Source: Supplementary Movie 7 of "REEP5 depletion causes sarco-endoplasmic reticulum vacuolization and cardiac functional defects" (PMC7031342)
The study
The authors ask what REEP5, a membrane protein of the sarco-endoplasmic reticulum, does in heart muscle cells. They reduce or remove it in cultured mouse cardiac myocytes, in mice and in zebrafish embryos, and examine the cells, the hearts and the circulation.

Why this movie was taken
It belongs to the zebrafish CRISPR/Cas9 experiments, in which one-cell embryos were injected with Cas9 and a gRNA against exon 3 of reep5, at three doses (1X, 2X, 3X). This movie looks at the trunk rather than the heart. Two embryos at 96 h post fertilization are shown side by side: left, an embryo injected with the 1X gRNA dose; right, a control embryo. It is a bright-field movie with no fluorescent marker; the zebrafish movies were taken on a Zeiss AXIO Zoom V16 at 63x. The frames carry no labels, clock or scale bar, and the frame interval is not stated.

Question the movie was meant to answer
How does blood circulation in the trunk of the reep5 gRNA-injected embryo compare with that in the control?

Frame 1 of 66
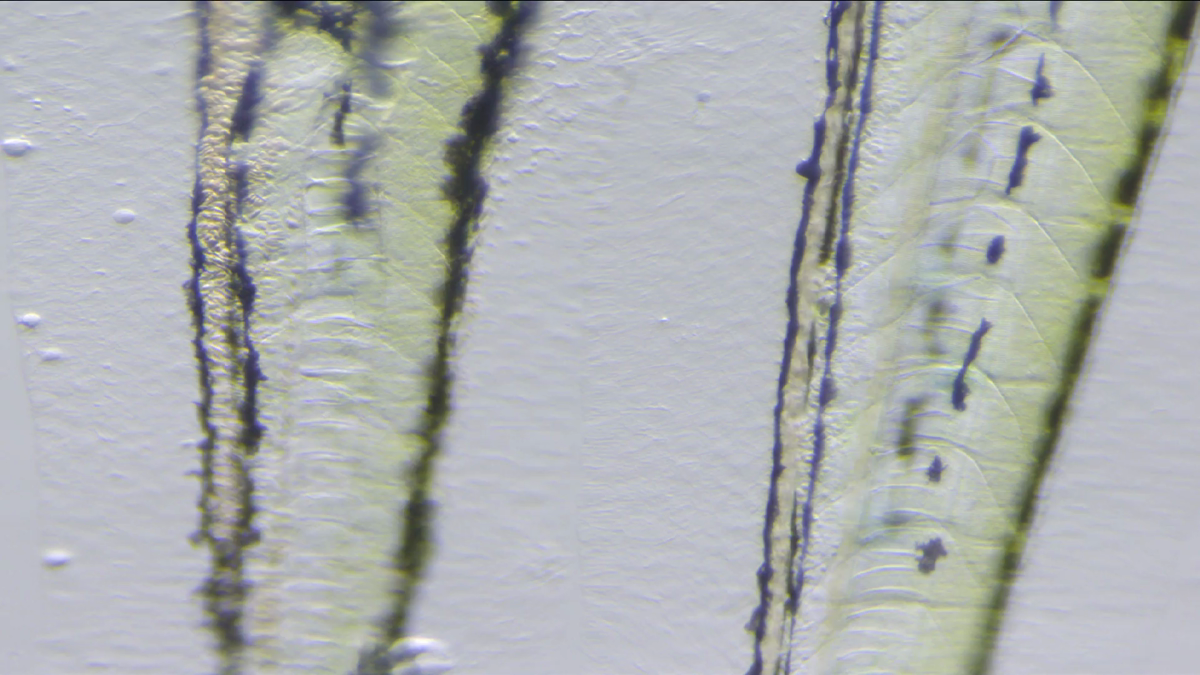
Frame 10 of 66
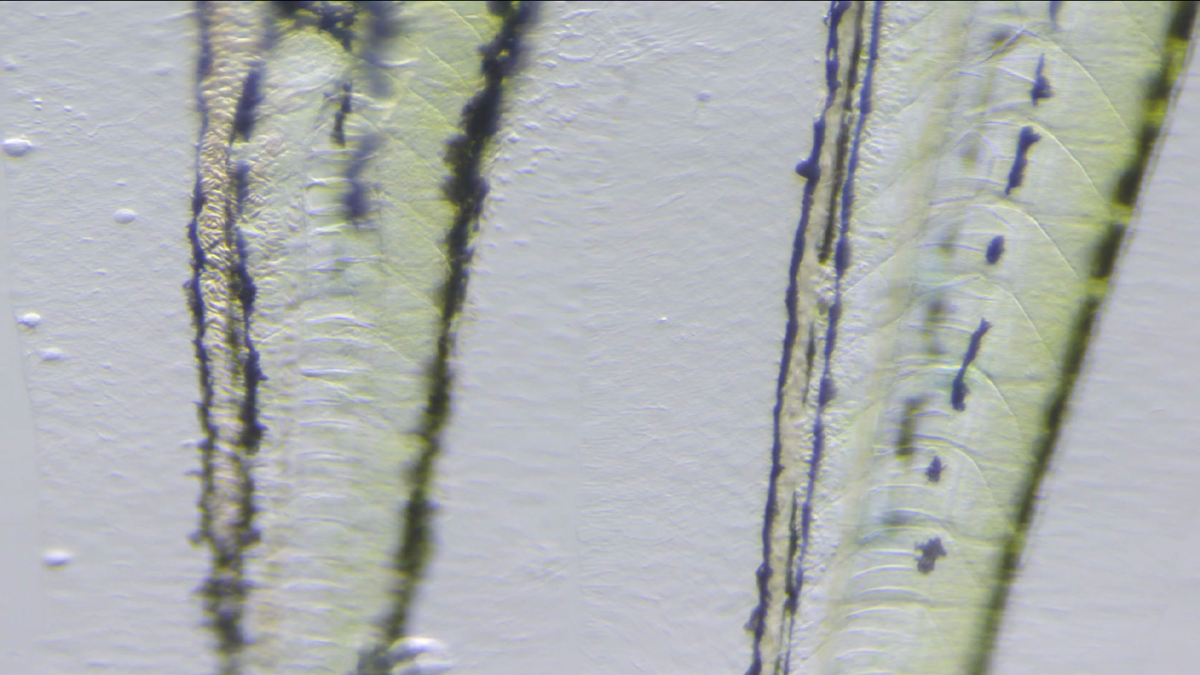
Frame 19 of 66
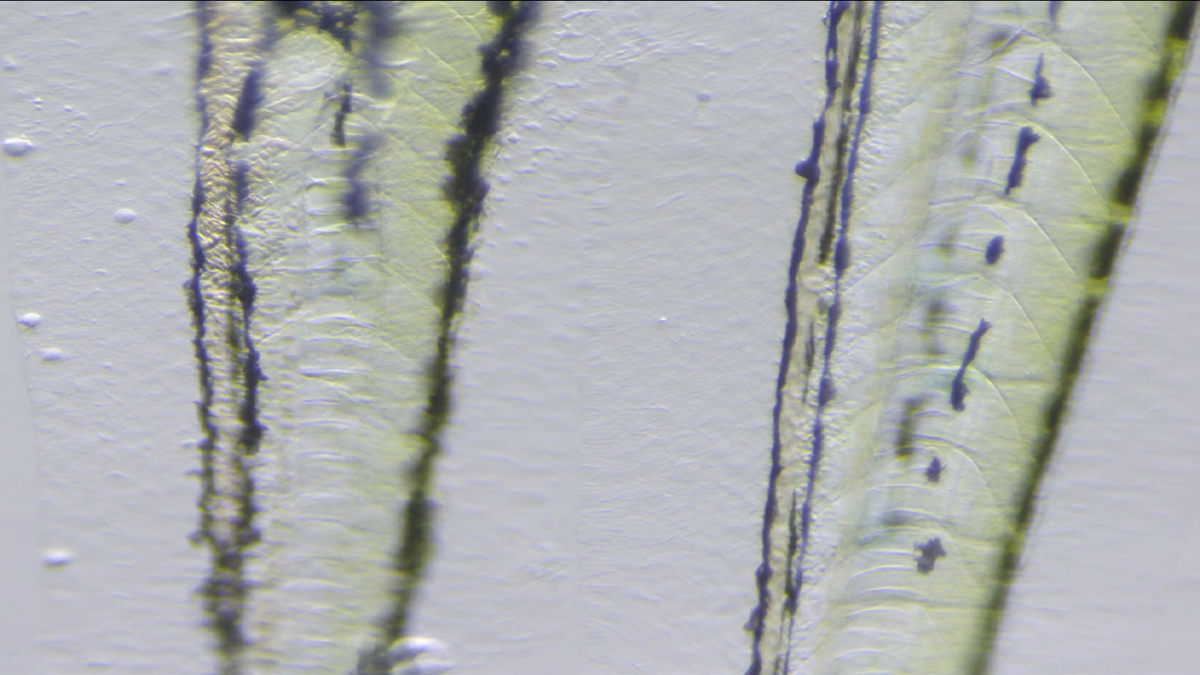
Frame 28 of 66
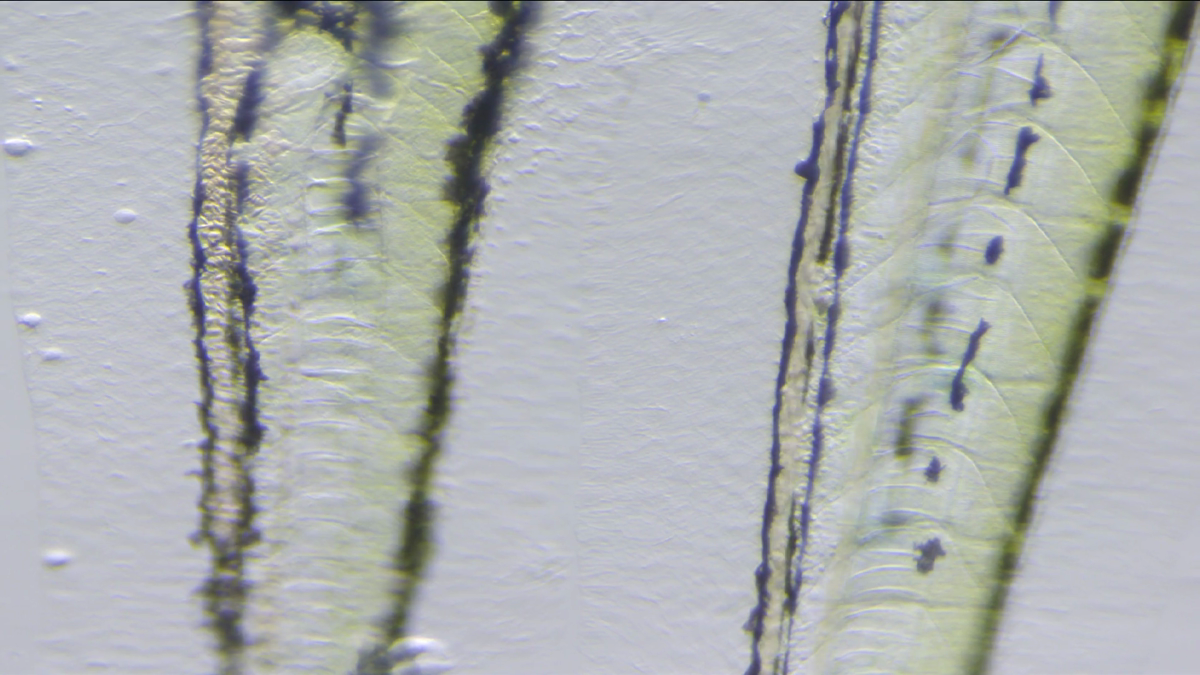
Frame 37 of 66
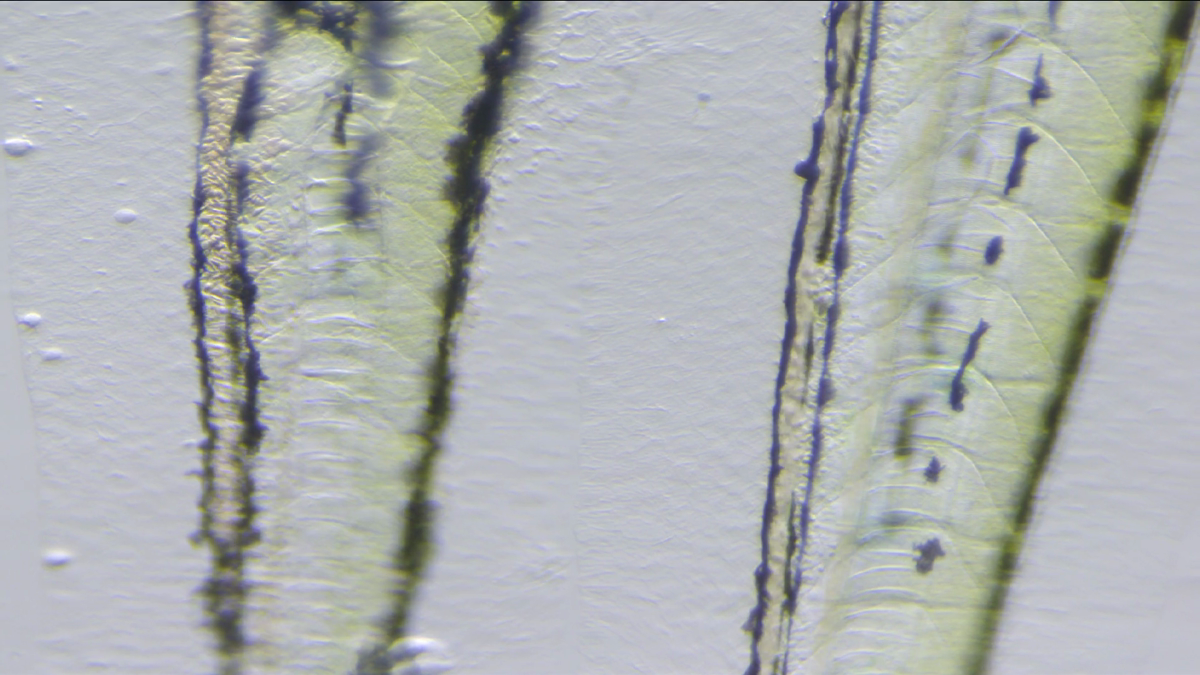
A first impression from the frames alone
Tail artery fed backward through intersegmental vessels, a collateral pattern that fits an aortic block as well as a weak heart. Seen (frame-by-frame notes): cells descend artery-linked intersegmental vessels, enter the artery and turn tailward. The artery quickens when cells arrive (about frames 23-25, 46-48 and 62), and the dorsal longitudinal vessel carries cells tailward. Established: arterial intersegmental vessels normally carry blood from the artery to the dorsal vessel, and zebrafish with a blocked proximal aorta (gridlock) can perfuse the tail through collaterals. Inference: a weak heart alone should slow all vessels but need not reverse arterial side branches. Reversal needs the dorsal vessel to be at higher pressure than the aorta here, so a local aortic narrowing or occlusion, or altered vessel connections, deserves equal weight. The background describes only heart muscle and does not predict this.

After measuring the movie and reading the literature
Tail artery refilled backward through its side branches
In one zebrafish embryo injected with a low dose of reep5 guide RNA, no blood cells are seen entering the filmed part of the main tail artery from the head side; they arrive along the back and run down small between-muscle vessels into it, a pattern that suggests, but does not prove, a blockage or missing stretch further forward.

Two needed tests fail or are missing, so they come first. Control ISV direction could not be measured, because cells move too fast for the frame rate; calling the flow reversed relies on established anatomy, in which arterial intersegmental vessels (ISVs) carry blood from the aorta up to the dorsal vessel. And no movie shows a second 1X trunk, so everything below is one embryo.

In that embryo a map of moving cells shows the aorta apparently starting at one side branch, ISV3. Headward of it, 6 of 9 bins along the expected aortic line are near tissue background and the other 3 sit at crossing vessels; tailward most bins are 5-11 times background. Both controls, in Movies 7 and 8, have an aorta throughout the field. Nearby vessels at the missing level are sharp and busy.

Of 5 ISVs reaching the aorta, none ascends. Three descend clearly (ISV5, 6, 8), ISV3 shows about five descending cell events but no correlation signal, and ISV7 is weak. Four of four tested stop at the aorta, while the known crossing vessel is detected by the same test. Aortic speed is 0.5-0.7 px/frame near the top, 1.6 below ISV5 and 2.4 below ISV6. Against this, it falls to 1.6 after ISV7 in a poorly focused stretch, and the flow proxy falls between ISV3 and ISV5. The dorsal vessel runs tailward and the vein headward.

The reader's arterial quickening is present near the five cell events, but distant segments sometimes peak together, so a shared pulse is as likely as entering cells pushing the column.

Inference: the dorsal vessel is at higher pressure than the tail aorta. A weak pump with an open aorta should not do this. I favour a functional aortic interruption at or ahead of ISV3 (about 0.65); an upstream shunt (0.15) or weak heart alone (0.12) remain. The block is not seen, a plasma-only lumen is not excluded, and this embryo's heart is not filmed. The 2X embryo has no flow and cannot test whether slow flow reverses.

The paper's text and movie list say only impaired or reduced circulation; Figs 7 and 8 show no vessel data. AV dyssynchrony is raised at 1X in Fig. 7k, so hearts at this dose are not all normal. The nearest paper I opened models normal tail flow with the opposite pressure order; gridlock is recalled, not opened. New here is retrograde aortic filling behind this movie's 'reduced circulation'. Cause, and any link to reep5, are untested. Angiography of the anterior aorta in several siblings would decide.

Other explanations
(a) Arteriovenous shunt or miswiring ahead of the field, leaving the tail aorta at low pressure: not excluded; a plexus near the vein lies beside the missing stretch. About 0.15.
(b) Weak heart alone with an open aorta: should slow every vessel and does not readily give a cell-free upstream aorta or descending aorta-joining ISVs. No slowed-heart control with moving blood exists here (the 2X embryo has no flow, so it cannot test reversal). A weak heart may also contribute. About 0.12.
(c) Upstream aorta open but cell-poor, out of focus or hidden: vessels at that level are sharp and active, and the large gain at ISV5 argues against a big hidden inflow; small plasma inflow is not excluded. About 0.06.
(d) ISVs pass over the aorta to the vein: against it in 4 of 4 tested (ISV3, 5, 6, 7); ISV8 untested.
(e) Aliasing or reversed playback: three lags agree for ISV5 and ISV8, slow aortic cells are followed continuously, and the vein runs headward. About 0.02.
Injection damage or off-target cutting could underlie any of these; no test here.

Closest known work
Nearest opened: PMC10721208 (passages), a model of normal zebrafish tail flow with pressure order caudal artery > arterial ISV > dorsal vessel > venous ISV. Same network; the injected embryo implies the opposite order between dorsal vessel and tail aorta. It also notes that dorsal-vessel flow need not be strictly head-to-tail.
Nearest known pattern, from memory and not opened: gridlock (hey2) fish, aortic block with collateral tail perfusion; searches 18, 22, 25, 26, 33, 34 returned no paper describing it.
PMC6737902 (passages) and PMC6294260 (where keywords hit only references): ISV artery-vein fate and flow; no reversal from the aorta side in what I read.
PMC8977097 (passages): reduced flow gives dorsal-vessel gaps; here that vessel carries blood.
PMC7278519 (passages): authors' REEP5 commentary; cardiac in what I read.
Left as new: retrograde aortic filling in a reep5-injected embryo, behind a movie described only as reduced circulation.

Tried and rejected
Control ISV direction by lagged correlation: no reliable moving peak; one Movie 8 control ISV (y10) shows a few descending streaks, but its ventral connection is unknown. Heartbeat from aortic speed: power spread over several periods. ISV3 by correlation: near zero; only cell events show direction. ISV1: inconsistent sign. Vein speed may be aliased; only direction used. Upstream lumen: not resolvable. My earlier wording that bursts match cell arrivals better than a rhythm is withdrawn: it was never tested.

